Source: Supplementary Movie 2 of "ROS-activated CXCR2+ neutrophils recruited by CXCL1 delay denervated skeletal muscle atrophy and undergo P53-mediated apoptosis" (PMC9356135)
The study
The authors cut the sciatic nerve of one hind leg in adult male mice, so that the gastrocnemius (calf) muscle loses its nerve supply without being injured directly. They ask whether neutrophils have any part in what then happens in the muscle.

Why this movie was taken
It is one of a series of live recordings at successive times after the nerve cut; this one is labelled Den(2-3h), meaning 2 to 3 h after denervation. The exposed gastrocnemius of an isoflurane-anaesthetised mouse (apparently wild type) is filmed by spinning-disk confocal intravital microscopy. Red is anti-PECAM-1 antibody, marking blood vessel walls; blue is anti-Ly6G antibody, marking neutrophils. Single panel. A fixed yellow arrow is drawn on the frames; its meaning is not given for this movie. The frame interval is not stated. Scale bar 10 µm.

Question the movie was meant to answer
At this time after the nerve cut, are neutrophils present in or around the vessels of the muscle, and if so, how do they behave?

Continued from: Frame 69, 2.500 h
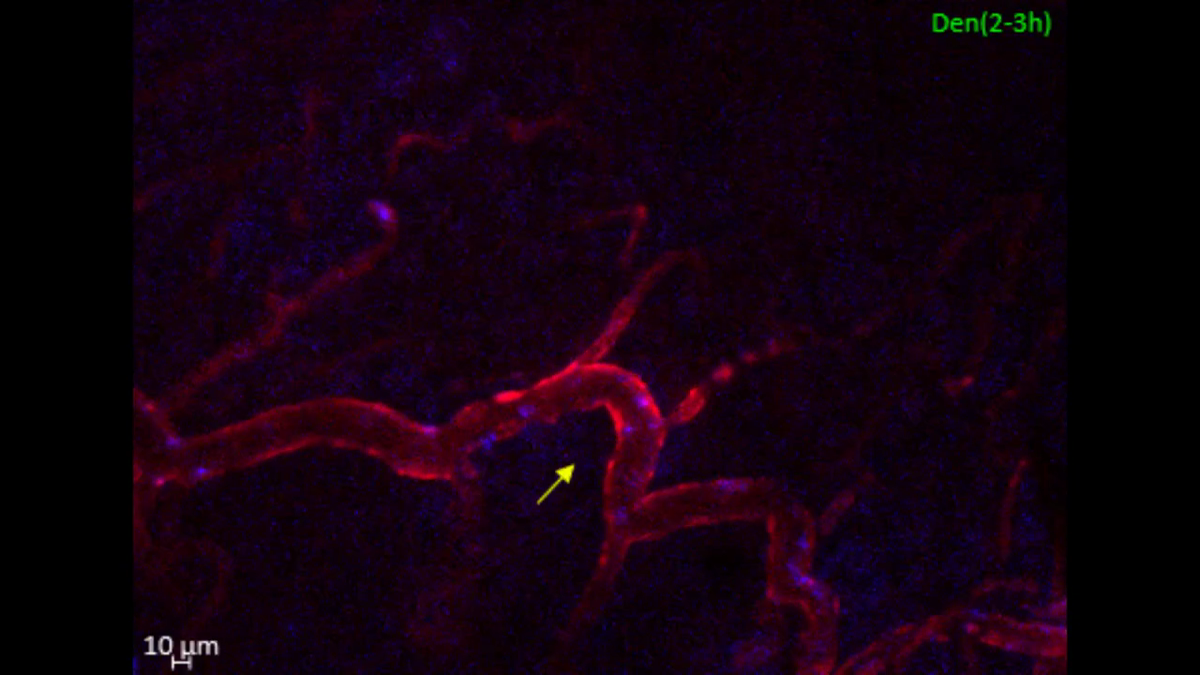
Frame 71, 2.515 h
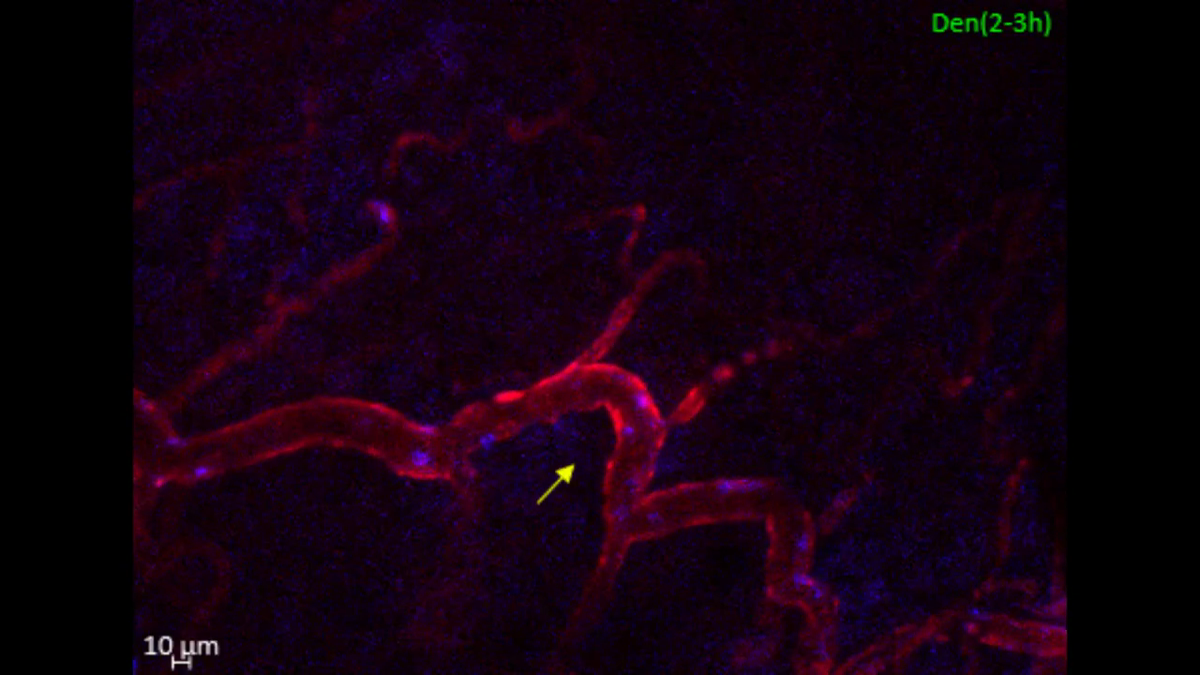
Neutrophils keep moving downstream past cells that stay arrested. The Ly6G-positive cell before the constriction is dim within the constriction at 2.507 h and compact again at 2.515 h just beyond it, near the lower wall of the straight segment. It has covered roughly 60 µm in two similar steps of about 30 µm, in the direction earlier cells took, which suits blood-driven rolling on short-lived, probably selectin-mediated bonds. Its dimming midway is probably a change of depth in the round vessel and not a release.

Upstream, the signal on the horizontal limb briefly looks double, then a faint cell appears in the lumen close to the side-branch junction. It may have rolled past the adherent cell, but the link is tentative.

Neutrophils at the outer bend and just below it, in the descending segment and in the distant narrow vessel hold their places, as do a few at the far downstream branch point. The cell-sized signal beside the weakly outlined wall at the constriction also stays put, so slow exit there remains possible but unshown.

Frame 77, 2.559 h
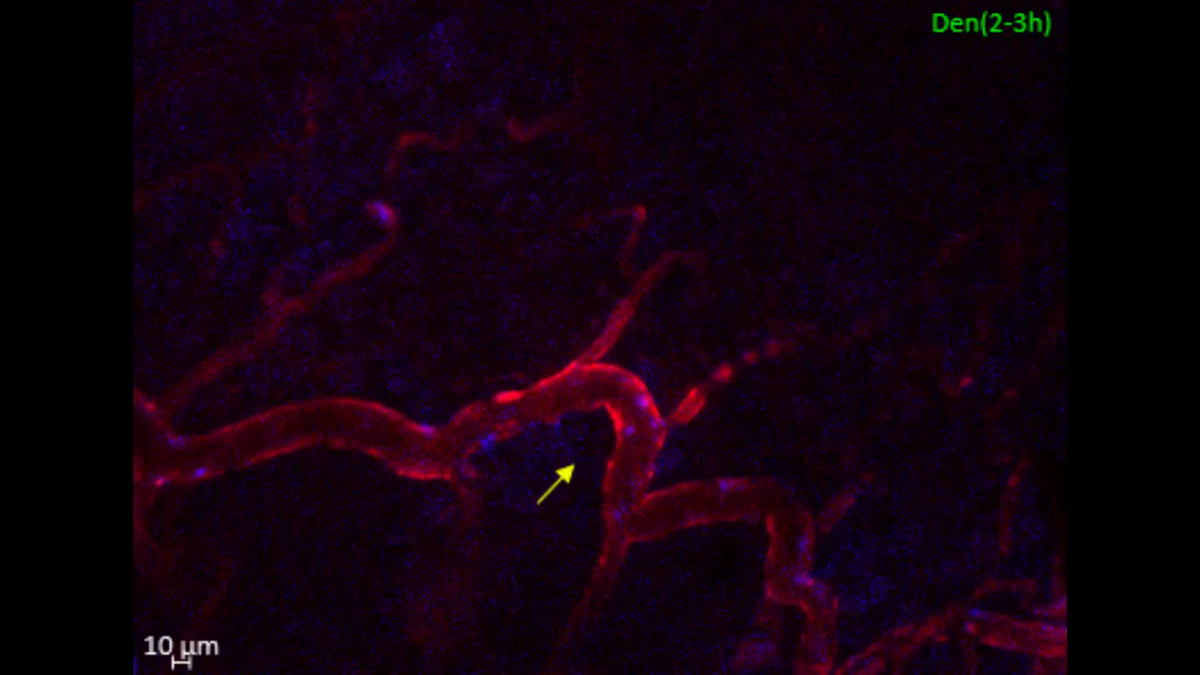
Transit through the main vessel eases, leaving mainly the arrested neutrophils. The compact Ly6G-positive cell just beyond the constriction was passing through and not captured: at 2.522 h a fainter spot lies about 25 µm farther along the straight segment, and weak spots still farther on in the next two views may be the same cell leaving. The faint cell near the side-branch junction also leaves its place. A weak spot close to the apex at about 2.54 h may be that cell, but the link is unsure. From about 2.55 h no traveller is seen. Arrivals have come intermittently throughout, so this lull need not mean the endothelium is becoming less adhesive.

One of the two neutrophils that shared the wall of the horizontal limb has now faded out, while its neighbour stays. This suggests that a held cell can let go, although a cell turning out of focus would look similar. Neutrophils at the outer bend and just below it, in the descending segment and at the far downstream branch point keep their places, as integrin-mediated arrest would predict. The cell in the distant narrow vessel has not advanced either, so adhesion and lodging both remain possible. Ly6G signal at the constriction does not spread into the muscle, so exit is still not shown.

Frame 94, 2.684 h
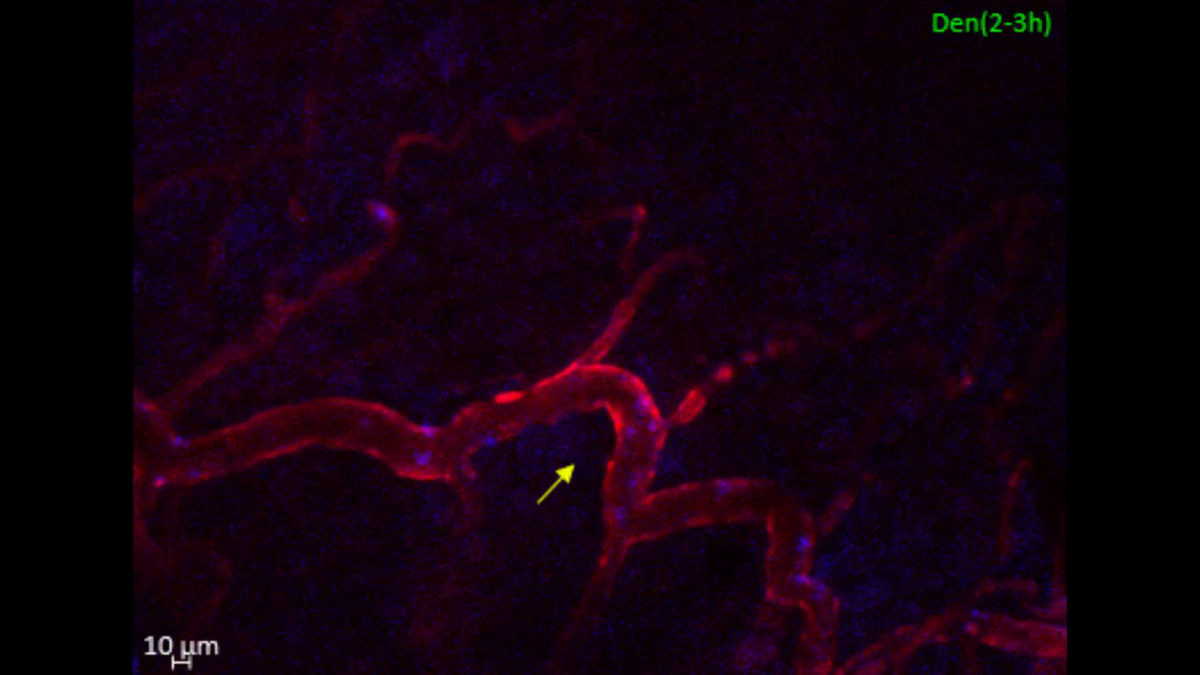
Neutrophil traffic through the main vessel has resumed, so the lull was a pause in arrivals and not a loss of endothelial adhesiveness. A Ly6G-positive cell enters along the horizontal limb at about 2.62 h and can be followed through the junction, up past the arrested cells, around the bend (2.647-2.654 h) and along the inner wall, to lie within the constriction near its lower wall at 2.684 h. It covers about 200 µm in nine views, mostly 17-25 µm at a time, a pace like that of the earlier travellers and again consistent with blood-driven rolling. Fainter cells in the straight segment come and go earlier in the interval, probably other brief interactions.

Near the downstream branch point, the neutrophil on the lower wall creeps several micrometres downstream while its signal fades by about half. That looks more like slow crawling or a gradual change of depth than sudden release. The outer-bend cell also dims somewhat in place.

Others still hold on: on the opposite wall of the constriction, just below the bend, on the horizontal limb, in the descending segment and in the distant narrow vessel. Signal beside the weakly outlined wall remains localized, so exit into the muscle is still unshown.

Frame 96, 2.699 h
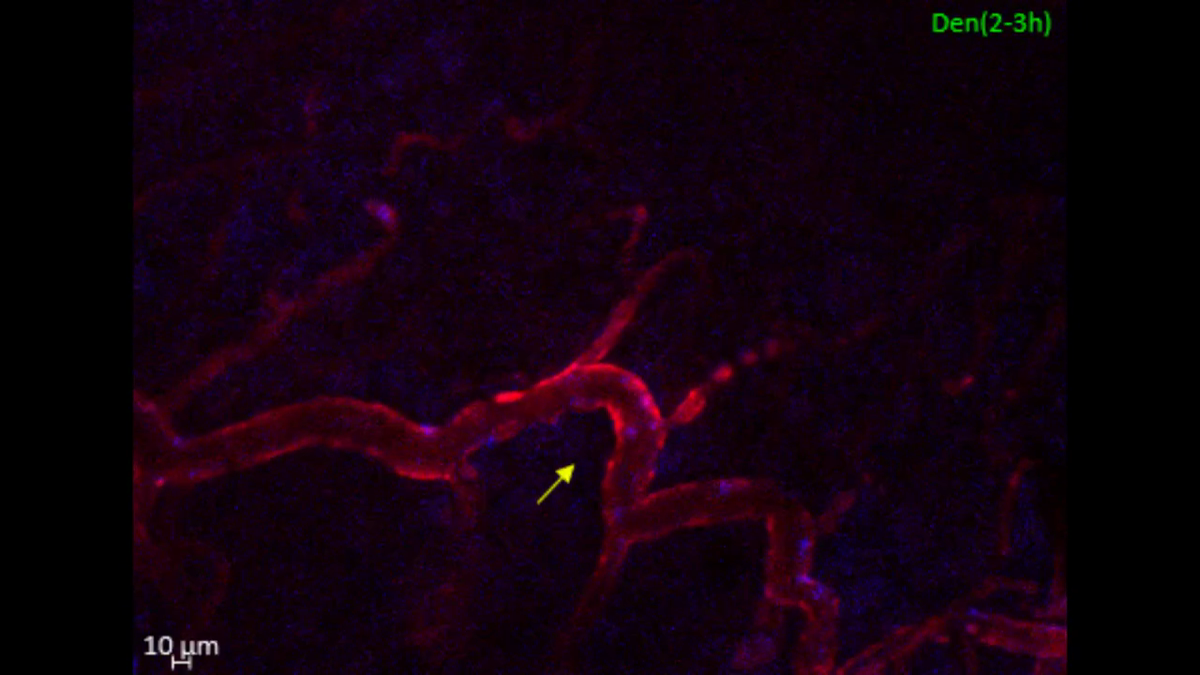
The neutrophil in the constriction does not arrest. This Ly6G-positive cell moves about another 20 µm into the straight segment by 2.691 h, looking fainter, and is gone by 2.699 h. It was therefore still in transit when last noted, and its direction again fits blood-driven rolling. Probably its short-lived bonds to the endothelium broke and the blood carried it away, though it may have rolled out of focus. No cell-sized signal appears in the muscle beside its last position, so exit there is unlikely.

Upstream, a small Ly6G-positive spot is newly visible inside the apex of the bend at 2.699 h. It may be the next arrival, but one view cannot show whether it is moving.

Neutrophils at the outer bend and just below it, on the constriction's opposite wall, on the horizontal limb, in the descending segment and in the distant narrow vessel stay put. The signal beside the weakly outlined wall has not moved outward, so exit remains unshown.

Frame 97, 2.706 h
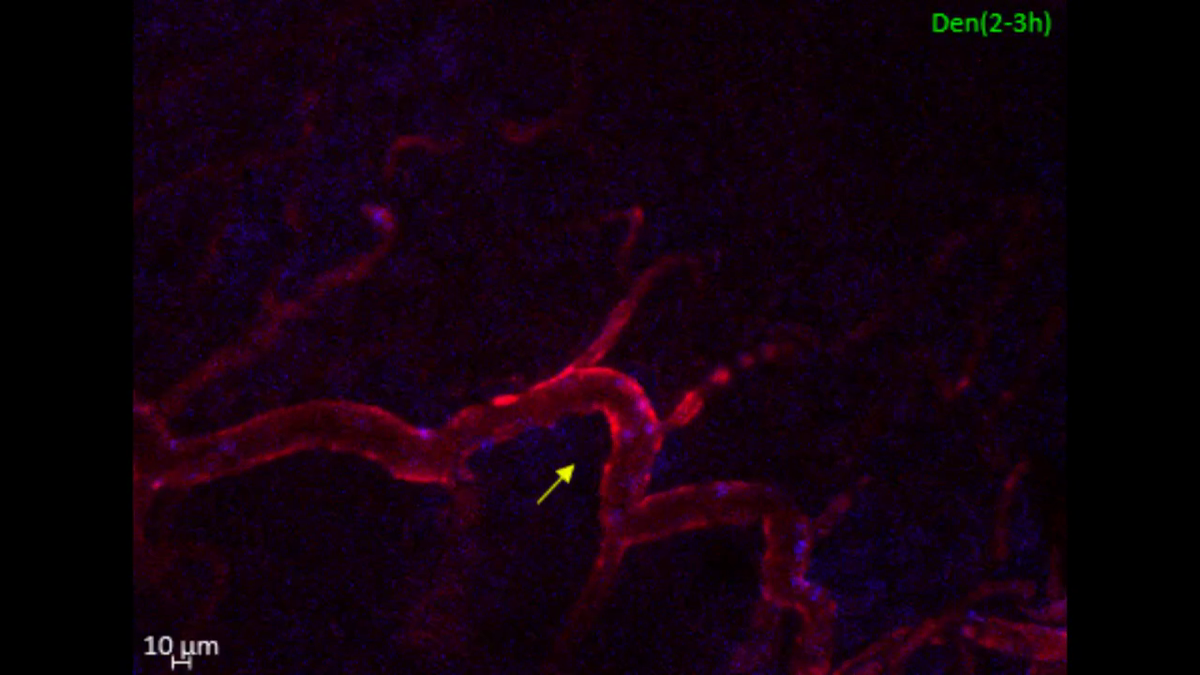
The neutrophils at the bend are holding, and this single step adds little that is new. At the outer wall, where a narrow side vessel meets the bend, a compact Ly6G-positive cell lies just upstream of the larger resident. It is a little clearer than at the last view but was already in this place before, so it belongs to the adherent group and is not a fresh arrival. The cell just below the bend keeps its place once the slight common shift of the vessels is allowed for. The faint spot inside the apex is barely distinguishable now, so whether it was a neutrophil at the wall or one just passing cannot be said.

Downstream, a faint cell is newly visible in the straight segment, about 90 µm beyond where the last traveller was seen two views earlier. That would need steps somewhat longer than most earlier ones, but cells do speed up in this stretch, so it may be the same neutrophil still rolling or drifting on.

The other arrested cells keep their places, and the signal beside the weakly outlined wall has not moved outward, so exit is still unshown.

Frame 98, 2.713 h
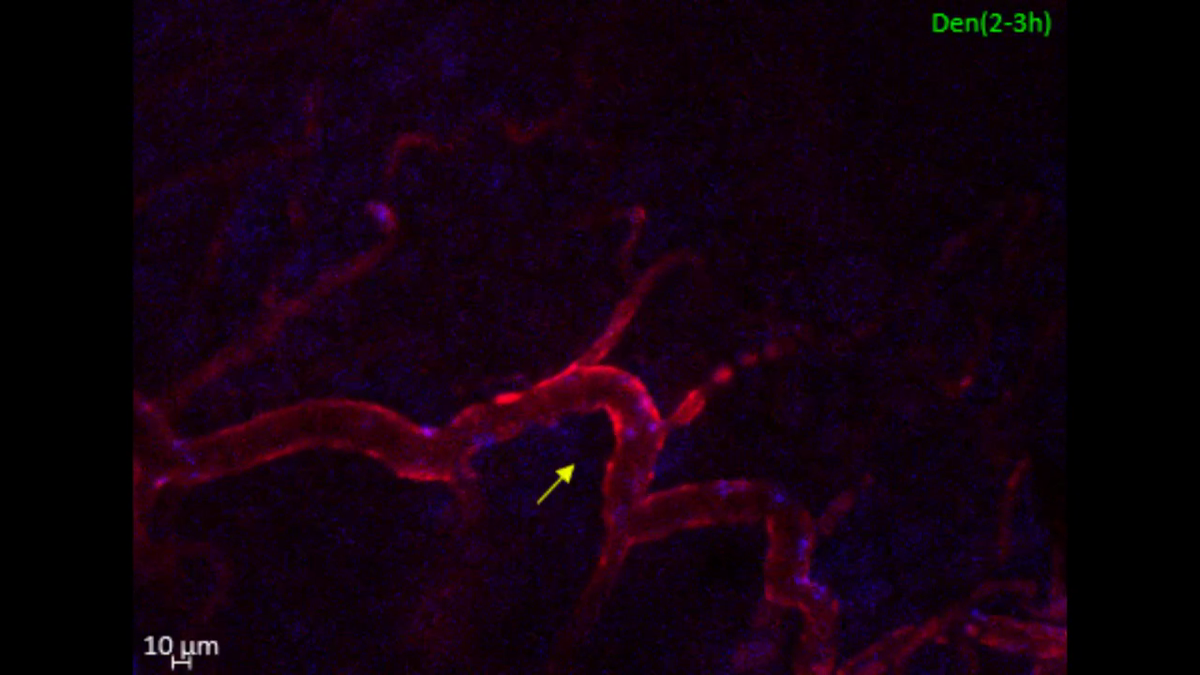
Neutrophils at the bend are being retained, while a new one turns up upstream. The compact Ly6G-positive cell at the outer wall, where the narrow side vessel meets the bend, is still there, as are the larger resident beside it and the cell just below the bend, consistent with firm, probably integrin-mediated adhesion. The apex spot has no clear counterpart now, so it was at most a brief contact.

A compact cell is newly visible where the horizontal limb meets the descending segment, on the route of earlier travellers. A weak spot about 15 µm farther back at the previous view may be the same cell on its way up. Downstream, the faint cell in the straight segment has left its place. A spot roughly 20 µm farther on, near the branch point, may be that cell continuing, which would fit another neutrophil in transit and not an arrest.

Other arrested cells hold, including those at the constriction and in the distant narrow vessel. Signal beside the weakly outlined wall stays localized, so exit is unshown.

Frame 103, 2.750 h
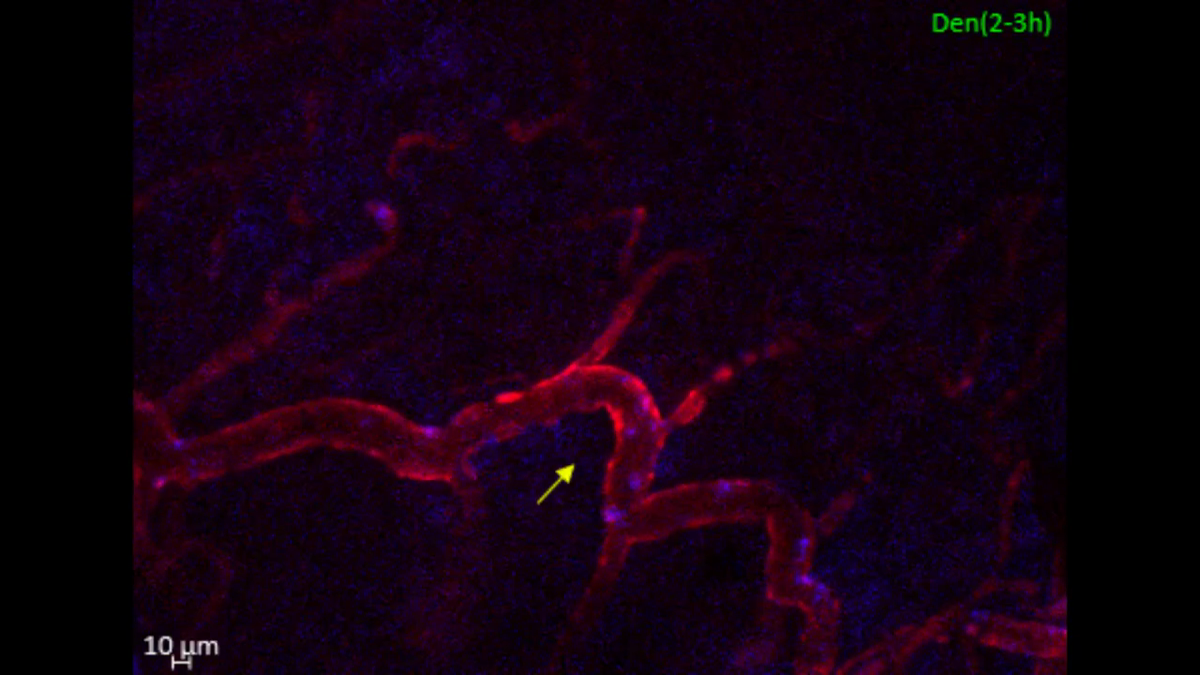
A neutrophil rolls in along the horizontal limb and slows as it crosses the side-branch junction. The Ly6G-positive cell where that limb meets the descending segment has left by 2.721 h, is partway along the limb at 2.728 h, and reaches the edge of the junction at 2.735 h. There it lies beside the faint neutrophil that has been held at the junction all along. Over the next two views it moves only 5-15 µm at a time, against about 25-35 µm in the limb, and by 2.750 h it is against the far wall of the junction. Disturbed or slower flow where vessels join could explain the slowing, as could more adhesive endothelium. Neither is imaged.

A second compact cell is visible in the vessel just toward the bend at 2.750 h. Its approach was not seen, so it may have come from either joining vessel or through the focal plane.

At the bend, the resident cells at the outer wall and just below it keep their places. Other adherent cells also hold, including those at the constriction and in the distant narrow vessel. Signal beside the weakly outlined wall stays patchy and does not move outward, so exit remains unshown.

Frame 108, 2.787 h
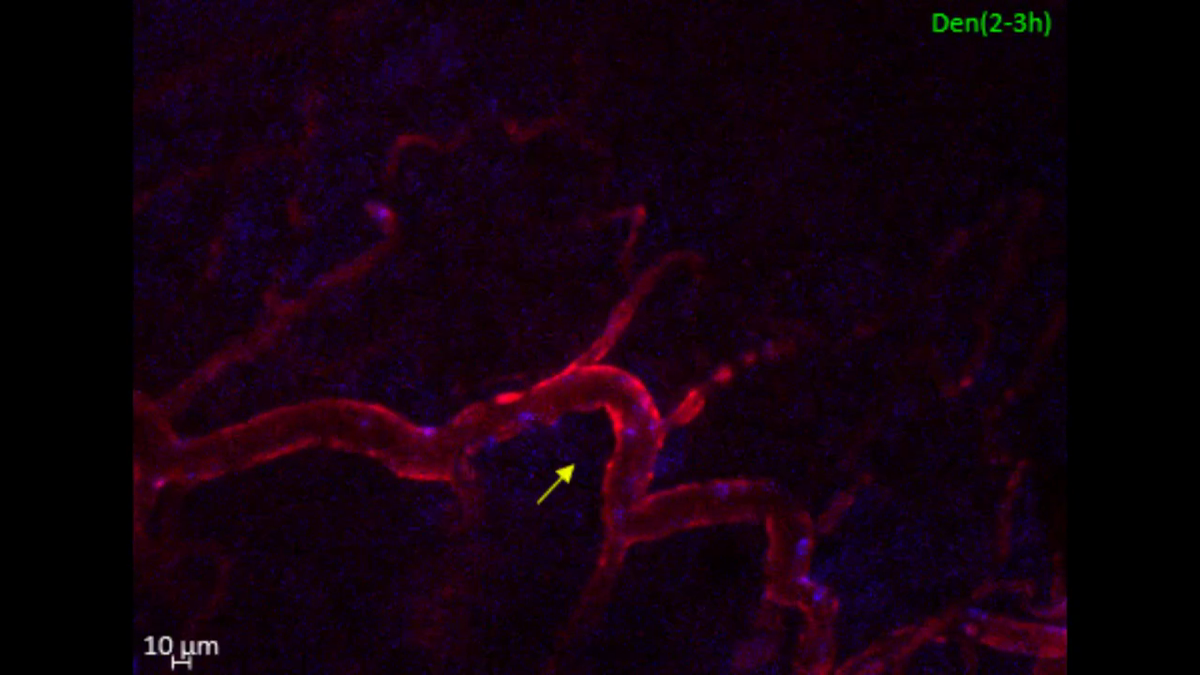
The neutrophil that slowed at the junction speeds up again and rounds the bend, so its slowing there was not capture. From the junction wall the Ly6G-positive cell moves about 10 µm by 2.757 h, lies just short of the arrested cell below the bend at 2.765 h, and is at the inner apex at 2.772 h. It then follows the inner wall toward the constriction in two similar steps, covering roughly 45 µm by 2.787 h. Its pace and direction match earlier travellers, again favouring blood-driven rolling on short-lived bonds. Because it now lies against the weakly outlined wall, its position alone would be ambiguous, but its path along the vessel argues against exit.

The passing cell briefly doubles the signal below the bend, and the neutrophil that has been held there since about 2.3 h is left in place afterwards. So the same stretch of endothelium supports both a lasting arrest and free passage. The second cell seen near the junction at 2.750 h is not distinguishable afterwards. The faint resident at the junction persists.

Other adherent neutrophils remain, with the outer-bend cell dimming in place, and none clearly enters the muscle.

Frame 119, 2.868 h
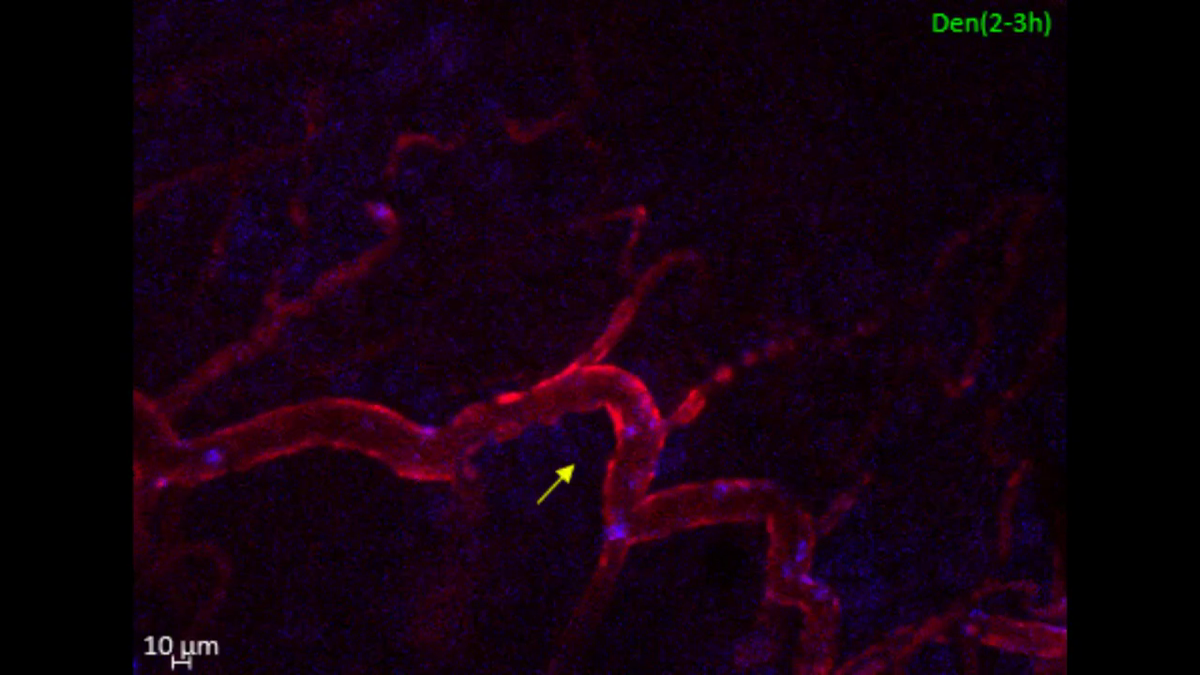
Neutrophils are still rolling through the vessel, and they now enter it from more than one branch. The cell on the inner wall reaches the constriction by 2.801 h, about 55 µm on, is faint beyond it at 2.809 h, and was therefore inside the vessel throughout. Another compact Ly6G-positive cell appears at the lower wall of the constriction at 2.846 h, next to the opening of the small vessel, probably having come from it. It moves on at 2.853 h, and the bright cell near the far end of the straight segment at 2.868 h is probably the same one, moving about 100 µm in two views, perhaps skipping or released into the flow.

Upstream, one neutrophil runs from the descending segment (2.831 h) along the horizontal limb to the edge of the junction by 2.860 h. A second comes up the side branch below the junction at 2.853 and 2.860 h, and at 2.868 h a single bright signal occupies the junction where their paths meet. Flow joining from a side branch strongly favours a venule.

The neutrophil below the bend keeps its place at every view, as do those on the constriction's opposite wall, the horizontal limb and the distant narrow vessel. The outer-bend cell stays but is dim. Exit remains unshown.

